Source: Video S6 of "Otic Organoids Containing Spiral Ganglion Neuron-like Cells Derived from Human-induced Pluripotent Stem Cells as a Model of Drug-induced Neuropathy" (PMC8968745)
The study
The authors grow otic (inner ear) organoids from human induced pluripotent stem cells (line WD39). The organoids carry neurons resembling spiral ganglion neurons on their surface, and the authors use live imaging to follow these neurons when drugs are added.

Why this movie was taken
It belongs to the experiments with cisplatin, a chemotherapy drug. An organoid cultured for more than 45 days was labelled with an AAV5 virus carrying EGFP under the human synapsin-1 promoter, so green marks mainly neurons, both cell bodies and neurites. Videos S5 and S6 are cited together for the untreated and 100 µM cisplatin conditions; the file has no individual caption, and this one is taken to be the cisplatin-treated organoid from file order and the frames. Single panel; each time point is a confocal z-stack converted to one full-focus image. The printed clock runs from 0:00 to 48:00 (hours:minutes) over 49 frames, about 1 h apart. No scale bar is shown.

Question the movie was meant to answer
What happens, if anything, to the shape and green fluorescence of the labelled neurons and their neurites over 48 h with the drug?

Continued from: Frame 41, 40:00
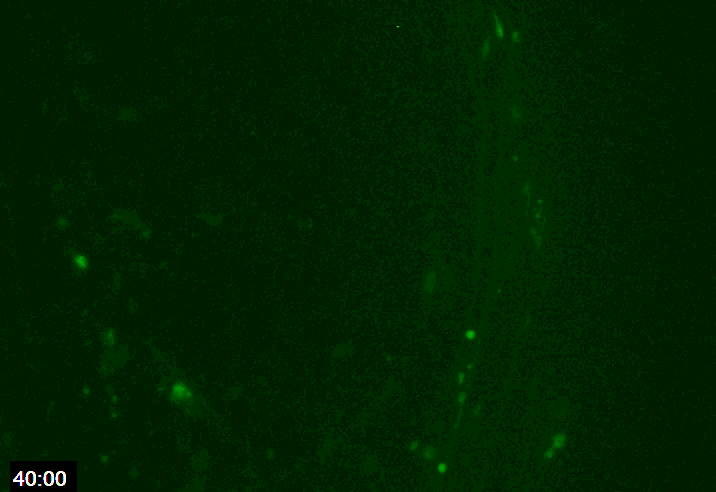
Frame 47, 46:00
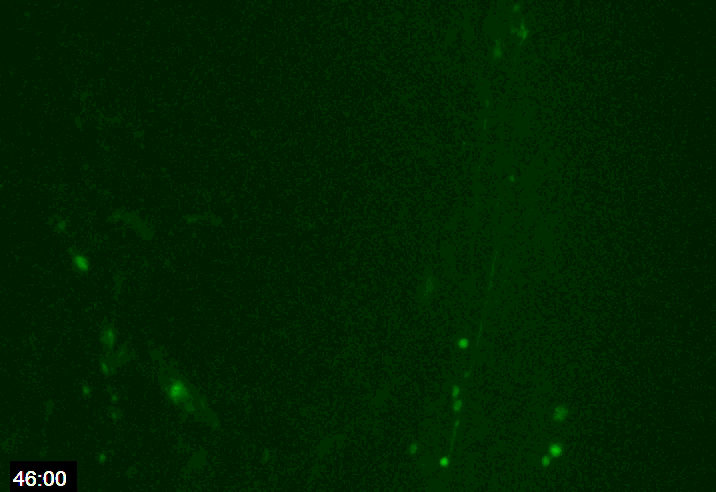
By 46 hours of cisplatin, the tract holds both cell remains and surviving neurites. The string of beads left by the elongated cell keeps fading to near background by about 43:00 while the round bodies lower down stay bright, consistent with leakage, dispersal or engulfment by unlabelled cells. A dim cell near the bundle's lower end also drops out of view.

A long, thin neurite nevertheless stands out along the bundle from about 44:00, and a stretch lower down runs toward a bright round body. It lies on the tract's old course, so better focus is likelier than regrowth, and the haze at 40:00 had hidden surviving processes. Whether these still join living somata is unclear.

At the upper end, the cell that stretched at 40:00 gives way to dim, irregular strands by 42:00, and a lobed body occupies this site from 44:00, possibly early breakdown. The spindle cell that had climbed the bundle stops beside it and by 46:00 has shortened into an irregular body. Beside the bundle's lower end, a rounded cell becomes bright and compact again, and a dim, mottled body last seen at 33:00–36:00 returns next to it. It is probably the second of the two originally brightest cells, so a change in depth is likelier than new fragmentation, though its lasting dimness allows some EGFP loss. Elsewhere movement is slight.

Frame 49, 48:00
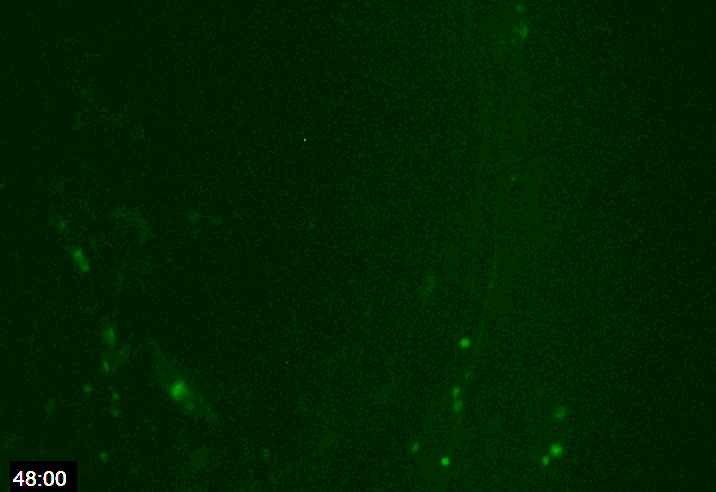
By 48 hours of cisplatin the tract is mostly quiet, with small losses continuing. At its upper end, the cell that had climbed the bundle as a migrating spindle breaks into two clumps by 47:00 and is almost gone an hour later, while the lobed body beside it stays visible. That favours fragmentation and EGFP loss, so a cell that moved normally well after its neighbours died still failed, probably through later commitment to the same death. Far from the tract, an oval cell becomes two-lobed at 48:00, perhaps early fragmentation, although two overlapping cells could look similar.

The long neurite is nearly continuous at 47:00 and patchy at 48:00, as other dim structures fade too, so this is probably focus or detection rather than acute degeneration. The round bodies beside it stay in place and hold their EGFP, consistent with little remaining motility, though retained EGFP does not prove they are alive.

Overall, clear injury appeared first in cell bodies, from about 27 to 28 hours, and at least one neurite outlasted it. In the companion movie taken to be the untreated organoid, most bright labelled cells keep their EGFP to 48:00, which supports an effect of cisplatin, but that is one organoid per condition.

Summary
Synapsin-driven EGFP fills neuron-like cells and their neurites on the otic organoid, so shape reports cytoskeletal state, and abrupt single-cell signal loss suggests leakage, detachment or engulfment. At 0:00 bipolar cells lie along a bundle of continuous neurites. For about 26 hours the tract remodels without widespread breakdown. One apparent soma resolves into two by 5:00, the pair separates along the bundle, and cells advance in bouts, some behind a leading process.

From 27:00–29:00 several cells contract, including both members of that pair, and by 30:00 one trails a row of round bodies, a pattern resembling apoptosis. These remains vanish by 33:00–34:00, and an elongated cell that survived this first wave breaks into fading beads by 40:00. Cisplatin probably acts through DNA damage that builds before cells commit to death, which would fit the delay. Injury is staggered: a spindle cell migrates until about 38:00, stops, and breaks up at 47:00–48:00. By 48:00 movement is slight, round bodies dominate the tract, and at least one neurite remains partly traceable.

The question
The movie answers this partly. It shows neurons changing from spindles to round or fragmented bodies, mainly from 27:00–29:00 onward; 22:00, 33:00 and 48:00 show the contrast. Individual cells lose EGFP while neighbours keep it (33:00, 34:00, 40:00), so that loss is real. Neurite signal is sparser by 48:00, but a long neurite seen at 47:00 shows that not all degenerate. Overall EGFP decline cannot be measured, because focus or detection shifts dim everything (2:00, 37:00), with recovery at 3:00, and cells on the organoid's outer side brighten and fade together (29:00–39:00). In the companion movie taken to be untreated, 14 of 16 bright cells followed from 4:00 to 48:00 kept their EGFP, with no similar wave of fragmentation. That supports cisplatin as the cause, as does cleaved caspase-3 rising in human otic spheroids at 10–50 µM [PMC12866767]. It remains one organoid per condition, and which file is which, with the 100 µM dose, rests on file order.

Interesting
First, labelled cells migrate along the bundle (4:00–38:00). Movement is well supported because landmarks hold still, but identity is not: they could be immature neurons translocating their somata, or glia-like cells. A nuclear reporter with βIII-tubulin, SOX10 and EdU staining would separate these and test whether the 5:00 pair arose by division.

Second, a neurite outlasts many cell bodies (29:00–47:00). Damage may begin in the soma, with axon breakdown following separately. Confidence is low to moderate, since a persisting neurite may belong to a living or unseen cell. Sparse two-colour labelling with caspase-3 and SARM1 inhibitors would test it.

Third, dying cells lose EGFP differently: one fragment cluster vanishes as a group within an hour (33:00–34:00), while the elongated cell fades over several hours. Engulfment by unlabelled cells could explain the first and leakage the second. Loss is clear, but its mechanism is a guess. Membrane-impermeant dye, annexin V and a phagocyte label at five-minute intervals would distinguish them.

